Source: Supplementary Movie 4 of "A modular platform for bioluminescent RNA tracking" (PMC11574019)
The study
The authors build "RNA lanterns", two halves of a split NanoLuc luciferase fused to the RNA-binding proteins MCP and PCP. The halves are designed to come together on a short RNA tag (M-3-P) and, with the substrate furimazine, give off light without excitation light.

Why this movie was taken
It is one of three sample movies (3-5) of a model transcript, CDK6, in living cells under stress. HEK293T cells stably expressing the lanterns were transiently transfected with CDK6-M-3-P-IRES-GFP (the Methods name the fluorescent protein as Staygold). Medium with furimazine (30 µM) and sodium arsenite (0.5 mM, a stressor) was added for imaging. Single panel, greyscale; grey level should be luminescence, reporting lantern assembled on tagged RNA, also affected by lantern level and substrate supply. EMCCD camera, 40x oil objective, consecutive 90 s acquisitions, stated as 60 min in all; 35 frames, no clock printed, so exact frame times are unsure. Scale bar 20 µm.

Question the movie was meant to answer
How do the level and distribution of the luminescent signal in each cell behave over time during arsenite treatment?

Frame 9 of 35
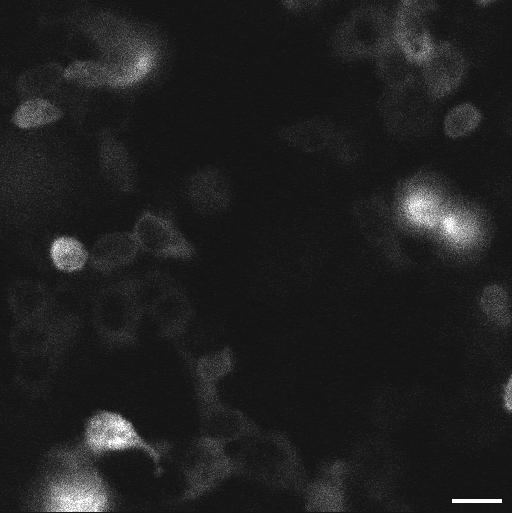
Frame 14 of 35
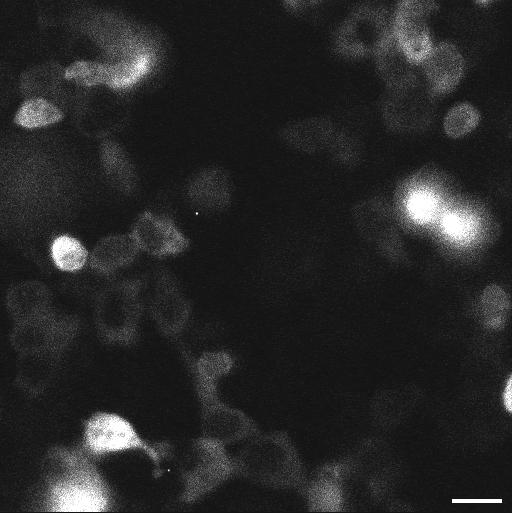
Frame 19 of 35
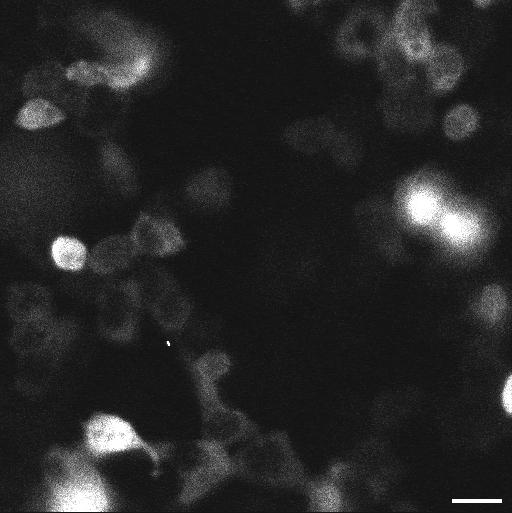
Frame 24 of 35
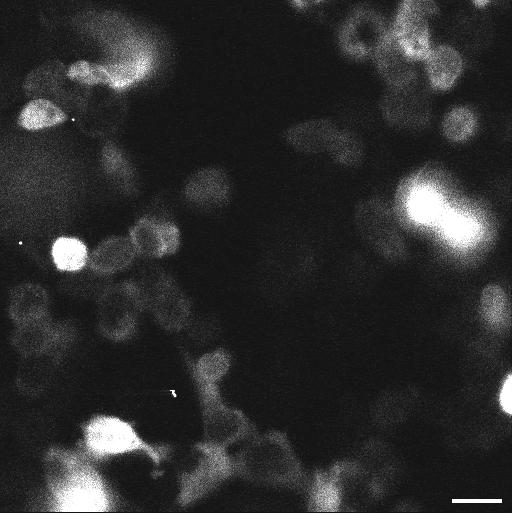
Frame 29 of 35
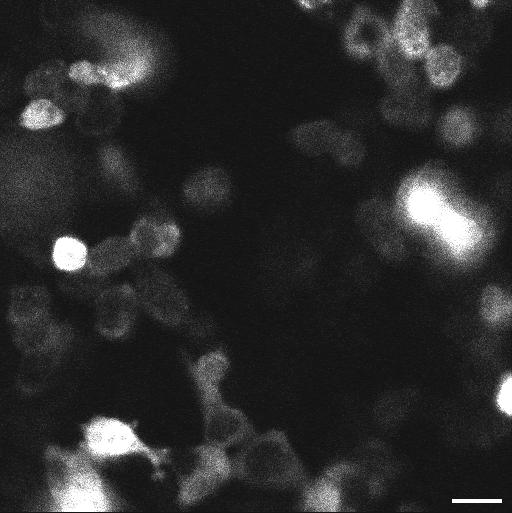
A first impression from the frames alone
Light output rises in two phases separated by a shared dip. Seen: after the first rise flattens, the notes record a fall of about 5-13 percent in most cells around frames 17-18, then a climb of about 40-65 percent by frame 24. One filling of the cells with furimazine should saturate smoothly, so a second rise needs a second event. Inference: a second substrate pool (dissolving precipitate, mixing), temperature, changed substrate uptake or export under arsenite, or a real gain in lantern assembly as stress remodels mRNPs. A shared cause is likeliest, but the background does not predict this shape.

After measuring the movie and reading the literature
Cells dim, then brighten, as a wave passes
Midway through this one movie nearly every measured glowing cell region dims slightly and then brightens by roughly half, in an order that runs from the lower right to the upper left of the field over a few minutes; the cause was not tested, but something arriving in the medium is likelier than a change in the tagged RNA.

What decides the cause could not be run: there is no movie with intact NanoLuc, with untagged RNA or without arsenite. What follows is firm on the light and tentative on its reason.

A lantern cell's glow depends on how many lanterns sit on tagged RNA and on how much furimazine reaches them. The first reader saw the glow level off, dip and climb again. In 37 unsaturated regions, 35 dim from frame 16 to 17 and none dims at any step from 19 to 22. In 154 tiles the median dip is 6.5 percent and the median later rise 44 percent, although about 32 tiles hardly dip. There are no repeated frames, no jump, steady sharpness and no gain step. Total light in widened masks shows the same course, and cell footprint barely changes.

The event is shared but not simultaneous. Region delays fit a plane with R2 0.85; 12 of 12 bottom-third regions are early and 15 of 16 top-third regions late. Could differing dip and rise sizes mimic this? Simulated simultaneous regions gave R2 0.02, and a shift fitted better than simultaneous events in 34 of 37 regions. A block bootstrap also supports both axes. Against this, the peak before the dip is not ordered and the onset of the fall is only weakly so. The travelling part is thus the trough and re-rise. The first rise shows no order. The speed, near 1.8 um/s, assumes 90 s frames.

This order speaks against a camera cause and against a common stress clock in every cell. It fits something moving in the medium, most likely a change in furimazine supply. That is inference: one exchange brought arsenite and furimazine together, a second slug is not documented, and the dip itself is unexplained. Oxygen, altered uptake or a diffusing stress signal remain possible.

None of the other four movies repeats the dip and front; Movie 2 alone shows a pause and a second climb. The finding is therefore one event in one field.

The paper plots only 0 and 45 minutes for CDK6, shows fixed-cell staining in Fig S12, and warns that luciferin availability and delivery affect signal. HEK293 work shows that NanoLuc substrates can be pumped out of cells. No report of such a front was found. What is left as new is the ordered dip and re-rise itself, a likely case of substrate-limited light. Its use is a caution: here brightness at two time points should not be read as RNA change without a substrate control.

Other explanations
1) Camera gain, exposure or display change: would be simultaneous; the order and steady noise slope speak against it. 2 percent. 2) Focus or sample tilt: sharpness steady and total light in widened masks also goes 1.01, 0.93, 1.36; 3 percent. 3) Bubble or shadow in the optical path: can give a moving dip, but a lasting gain in nearly all regions is hard; not tested directly; 5 percent. 4) Temperature: conduction would be too fast for this front (established physics), so only as moving liquid; 5 percent. 5) Cell rounding: light-weighted area falls about 3 percent in f18-24 and does not track the rise (r 0.13); 2 percent. 6) Oxygen or arsenite changing substrate uptake or export, carried in the medium: would be ordered too; not tested; 8 percent. 7) A stress signal passing from cell to cell that changes lantern, RNA or uptake: not excluded; 4 of 4 untouching regions follow the predicted sign, which does not favour contact-borne spread but leaves a diffusing signal; 7 percent. 8) Simultaneous cell-intrinsic mRNP remodelling: against it, the simultaneous null gives R2 0.02 versus 0.85; but weak order of the dip's onset leaves some room for a simultaneous start; 3 percent.

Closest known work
Nearest opened: PMC11574019, the source paper; same movie, and states that signal depends on luciferin availability and delivery; lacks the dip, re-rise and spatial order. PMC10659404 (passages opened): HEK293 cells with NanoLuc, some substrates exported by ABC pumps, so cell light depends on transport; plate reader over minutes, no arsenite, no spatial data. PMC5640625 (search opening only): astrocyte calcium waves spread partly by diffusing ATP; different signal and cells. PMC13639341 (search opening only): EMCCD noise in cell bioluminescence. What is left as new: a measured, position-ordered dip and re-rise across one lantern field. Nine searches of titles and abstracts (eight returned relevant-topic lists, none a match) found no such report; this does not prove absence.

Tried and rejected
Gain step, duplicate frames, drift, focus, saturation, brightness bias and cell rounding. Amplitude differences mimicking a delay: rejected by the simultaneous null. Negative or weak for the front: tile peak time not ordered, fall onset only weakly ordered, first rise not ordered, delay moderately correlated with rise size (-0.40) and dip size (-0.32) though the order survives removing both. Movie 3 order not used (8 regions). Tile and region permutation p values ignore blur between neighbours, so the block bootstrap is the safer test. The earlier label 'artefact' was withdrawn because delivery as the cause was not tested.

